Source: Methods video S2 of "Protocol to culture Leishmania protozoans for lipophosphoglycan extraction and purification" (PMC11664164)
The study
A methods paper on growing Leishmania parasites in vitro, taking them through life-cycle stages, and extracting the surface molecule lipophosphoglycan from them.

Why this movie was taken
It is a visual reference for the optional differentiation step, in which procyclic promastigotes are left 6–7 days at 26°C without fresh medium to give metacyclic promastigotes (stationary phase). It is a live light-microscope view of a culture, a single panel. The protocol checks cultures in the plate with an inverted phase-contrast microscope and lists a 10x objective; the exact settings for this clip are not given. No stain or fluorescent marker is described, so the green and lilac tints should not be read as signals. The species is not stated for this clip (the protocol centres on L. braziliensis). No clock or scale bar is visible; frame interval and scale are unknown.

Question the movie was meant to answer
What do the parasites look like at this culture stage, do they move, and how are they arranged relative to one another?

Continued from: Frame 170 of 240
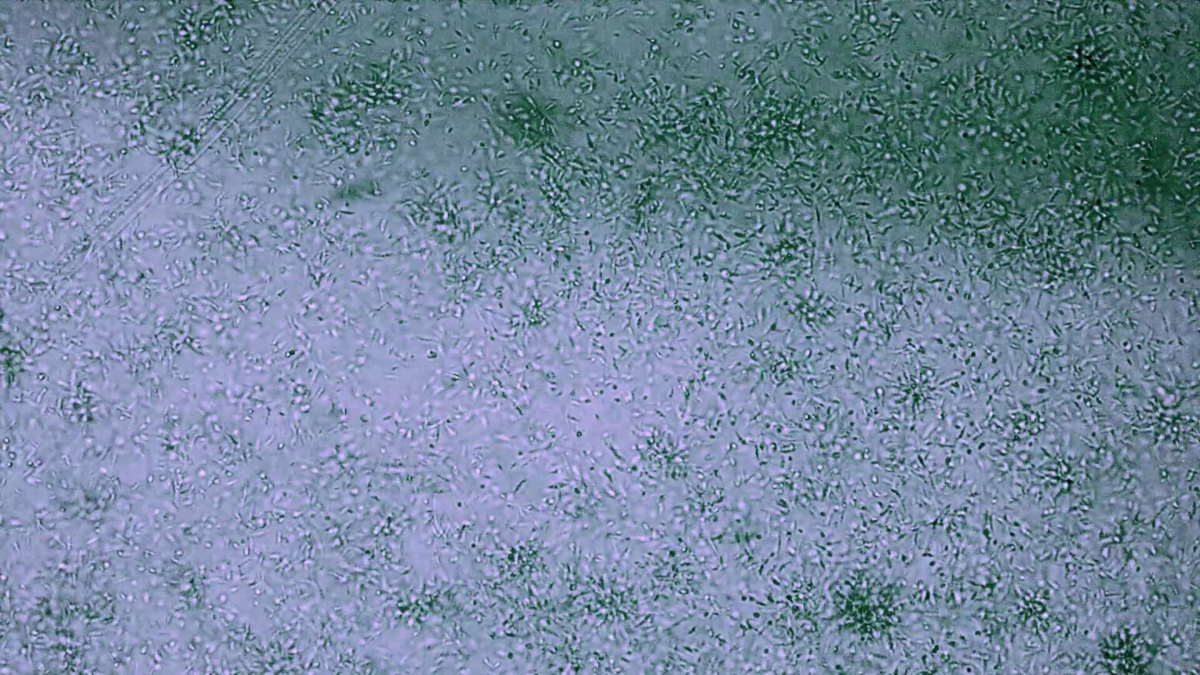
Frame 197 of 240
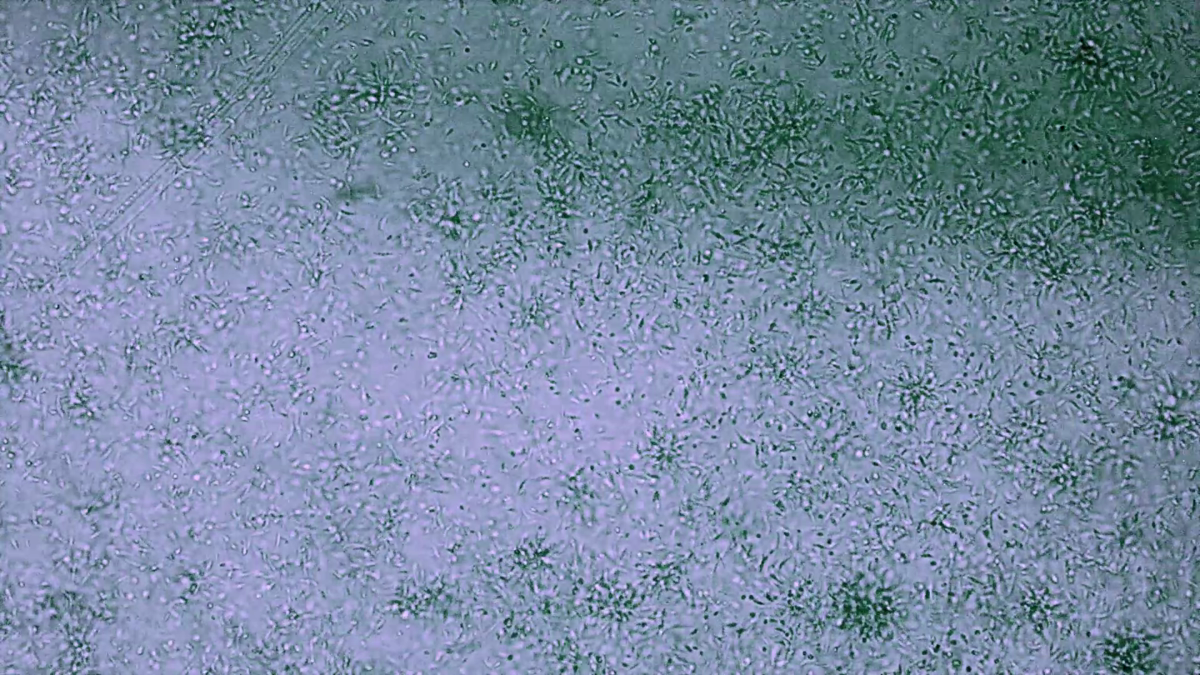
The parasites' small groups look reversible, while one of the more stable small rosettes starts to lose its symmetry. Below the clearing, a loose radial group becomes recognisable early in the interval and remains to the end, close to where one faded. Cells may have regrouped there, or an attached group may have moved back into focus, perhaps helped by a core stuck to the dish. The small rosette farther from the shaded crowd, round at first, becomes drawn out toward its larger neighbour in the second half, and bodies fill the gap between them. Its cells may be pulled or may be attaching to both groups.

Along the edge of the shaded crowd, a knot nearer the scratch gains a dark centre midway and keeps it, while one farther along fades into surrounding spindles. Opposite changes at neighbouring sites argue against a single focus shift, but local depth changes remain possible. The rosette beside the clearing contracts from an open tangle to a smaller star without moving far, so its tethered cells probably pivot or detach. None of this identifies metacyclics.

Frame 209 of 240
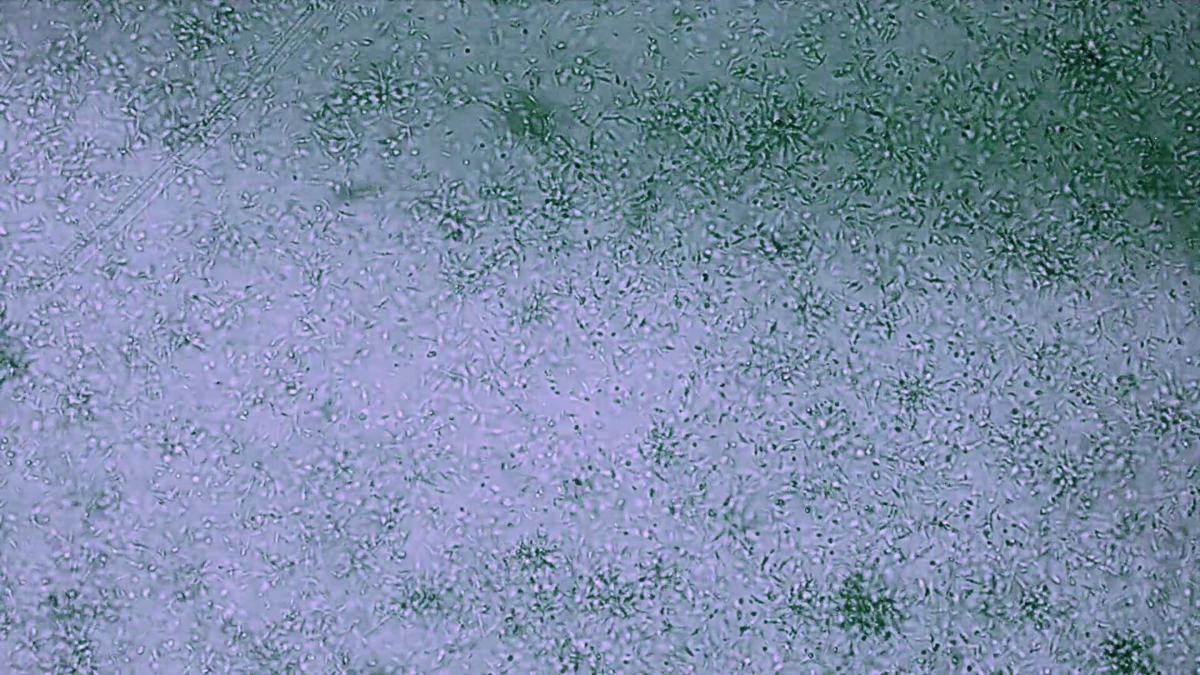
The parasites' small groups come apart at two sites, while the larger rosettes keep their cores. The small rosette that had been drawn out toward its larger neighbour is still a dark knot at first, but by the end it is a diffuse scatter of cells reaching to that neighbour. Cells may be letting go, shifting to the larger group or leaving focus; none can be followed across. Below the clearing, the loose radial group that had reappeared persists through most of the interval, then draws into a small dark knot among scattered spindles. A few cells could pull free or pivot out of focus there.

Beside it, the blurred patch stays in place and shows radiating bodies, which supports a group lying just outside the focal plane. Along the shaded crowd's edge, a knot becomes more distinct late in the interval, while a cluster near the edge of the field loosens. The densest cluster and the rosette beside the clearing keep their cores. More than half of the dark bodies stay where they were, so change remains local, with no culture-wide dispersal.

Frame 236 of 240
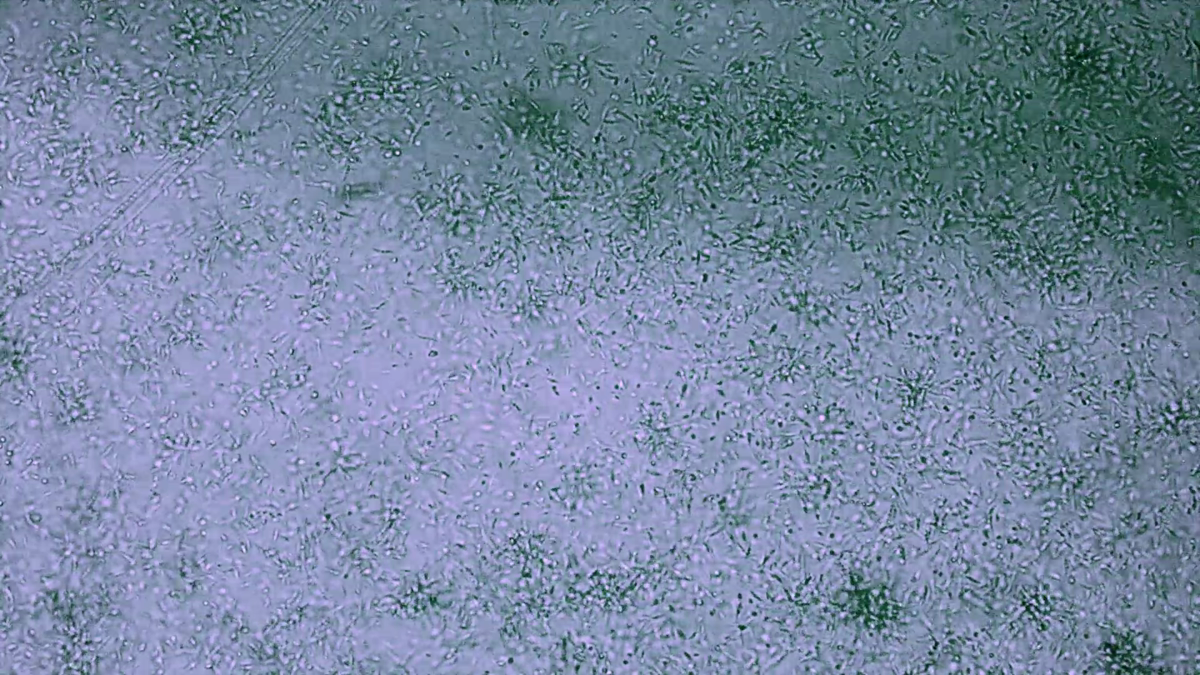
One small rosette disappears into its neighbour's surroundings during this interval, while the larger rosettes persist. The rosette that had been drawn out loses its star altogether, and a slanting string of cells now runs from the larger cluster through the place where it stood. Its cells may have joined that cluster, swum off or left focus, since none can be followed. In the gap between the clearing's rosette and the blurred patch, a small star of slender cells becomes distinct midway and remains. It may be newly gathered cells or a group rising into focus.

Below the clearing, the small dark knot softens into a pale, blurred radial group at the same site, which fits attached cells shifting out of focus, though cell exchange cannot be excluded. The blurred patch beside it keeps its place and shows radiating bodies, again like a rosette just off the focal plane.

The rosette beside the clearing becomes a paler, more open star late on and shifts about a body length toward the shaded crowd, while the scratch in the dish stays still. Its cells are held to one another, but not firmly to the plastic. The densest cluster keeps its core. Tethered and separate promastigotes coexist, but nothing shows which are metacyclic.

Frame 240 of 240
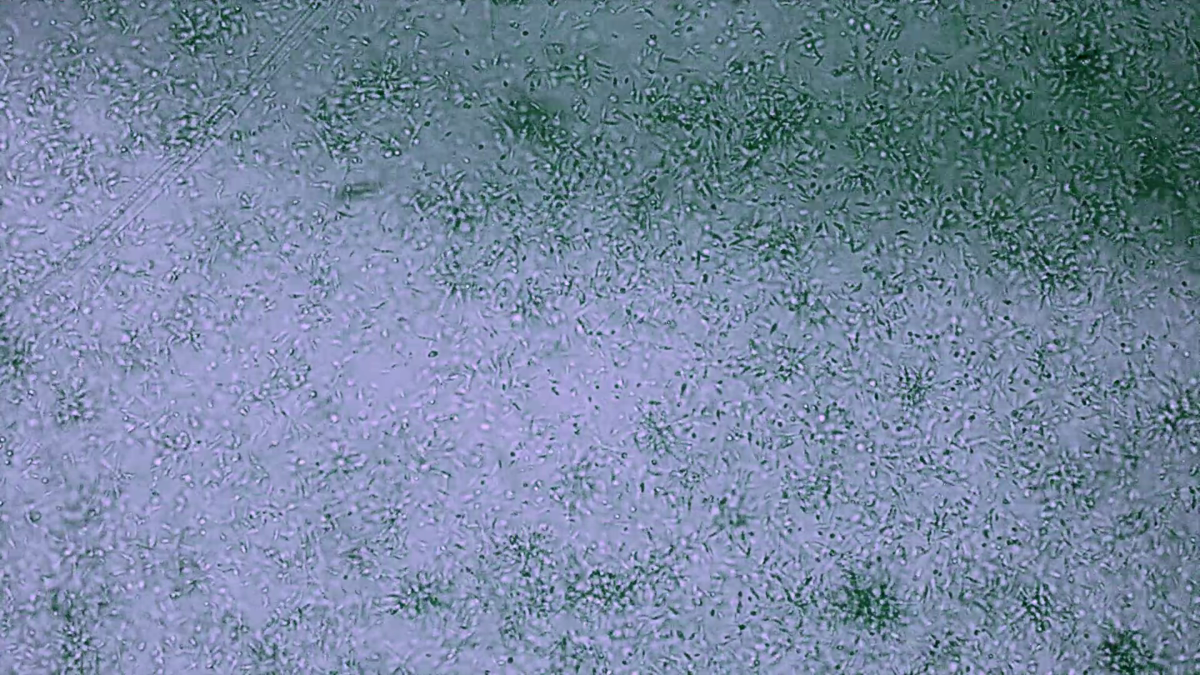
The culture ends with the same mixture it began with, tethered parasites in rosettes among separate cells, and nothing gathers or disperses over these last four frames. The small star-shaped rosette beyond the clearing keeps its core while its radiating bodies shift slightly. The larger clusters near it also stay in place, as expected if attachment holds the cells while their flagella still beat. Nearly nine in ten dark bodies, slender as well as round, keep their place and shape, so stillness over so short a time does not mark a cell as dying.

Across the movie, the strongest evidence is for lasting cell-cell attachment in large rosettes beside separate cells that turn and wriggle more than they travel. The rosettes are not all fixed to the dish: several shifted by about a body length toward the shaded side while the scratch stayed still. One small rosette was lost beside a larger neighbour, but whether cells truly passed between groups remains open. A mixture like this fits a stationary culture, but neither shape nor movement here shows how many parasites have become metacyclic; that would need a test such as lectin binding or LPG analysis.

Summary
Leishmania promastigotes are single-flagellum cells that can swim alone or gather in rosettes, typically with flagella inward. In this culture separate and clustered cells coexist throughout. From frame 1, slender separate cells lie in all directions around radial clusters. They move slowly and unevenly: about half of the dark bodies keep their place and shape to frame 18, and about a quarter from frame 31 to 61. Those that can be followed shift by only about a fifth of a body length in 30 frames, so turning and wriggling outweigh swimming runs, and a few cells never move. Fast or out-of-focus cells could be missed.

The large rosettes, including the densest one, keep their cores to frame 240 while their outer bodies swing, open and tighten. Several drift by about a body length toward the shaded side while the scratch in the dish stays still, so they are held together more firmly than they are held to the plastic. Smaller groups fade and reappear between frames 80 and 240, by cell exchange, movement in depth, or both. One small rosette becomes drawn out toward a larger neighbour (frames 187–209) and is gone by about frame 220. The culture as a whole neither gathers nor disperses. Differentiation takes days, and no progress toward the metacyclic form is visible. Real time is unknown, so only frame numbers can be given.

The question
The movie answers the question partly. Arrangement is the clearest part: slender promastigotes, mostly unaligned, mix with compact round cells and rosettes, which frames 1, 110, 197 and 240 show at largely the same sites. Movement is real but mostly local: cells change angle around stable cores, and almost no body that can be followed travels more than a body length in 30 frames. In the study's companion culture clip, the same measurement finds about one followed cell in twelve travelling farther than that. The motile fraction and speed remain unknown, because half of the bodies cannot be followed and the frame intervals are unknown. Appearance is answered only coarsely: flagella are unresolved and there is no scale. The dark cell cores are about a tenth shorter and narrower than in the companion clip, the direction expected for stationary cells, but crowding and focus differ. That clip is much sparser and also contains rosettes, so rosettes alone do not mark a stage. No frame identifies metacyclics.

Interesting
1. Separate cells hardly travel. In *L. mexicana*, culture-derived metacyclics average about 30 µm/s and procyclics about 18 µm/s [PMC8238501], so free swimmers should cross body lengths within a second. Crowding, adhesion, spent medium or selection of settled cells by the focal plane could explain the stillness. I am confident that followed cells stay local, but not why. Diluting the culture, adding fresh medium and imaging at a known rate above the dish floor would separate these.

2. Large rosettes outlast small groups, and persist in a culture meant to yield metacyclics. More contacts per cell could stabilise them, and they may hold immature cells; in other work, rosettes have been linked to non-metacyclic promastigotes. Both ideas are untested here. A few fluorescent parasites imaged at several depths would show who joins and leaves, including at the small rosette lost beside its neighbour. Rosette and free cells could also be separated and compared for LPG structure and metacyclic gene expression.

3. Compact round cells stay put near the clearing, as do many slender ones. The round ones may be dying or resting, or debris. In *L. amazonensis*, some stationary-phase promastigotes expose phosphatidylserine and die by apoptosis, and, as reported earlier for *L. major*, such cells aid infection by the living ones [PMC2684641]. My confidence is low. Viability dye, annexin V and regrowth in fresh medium would help separate these possibilities.

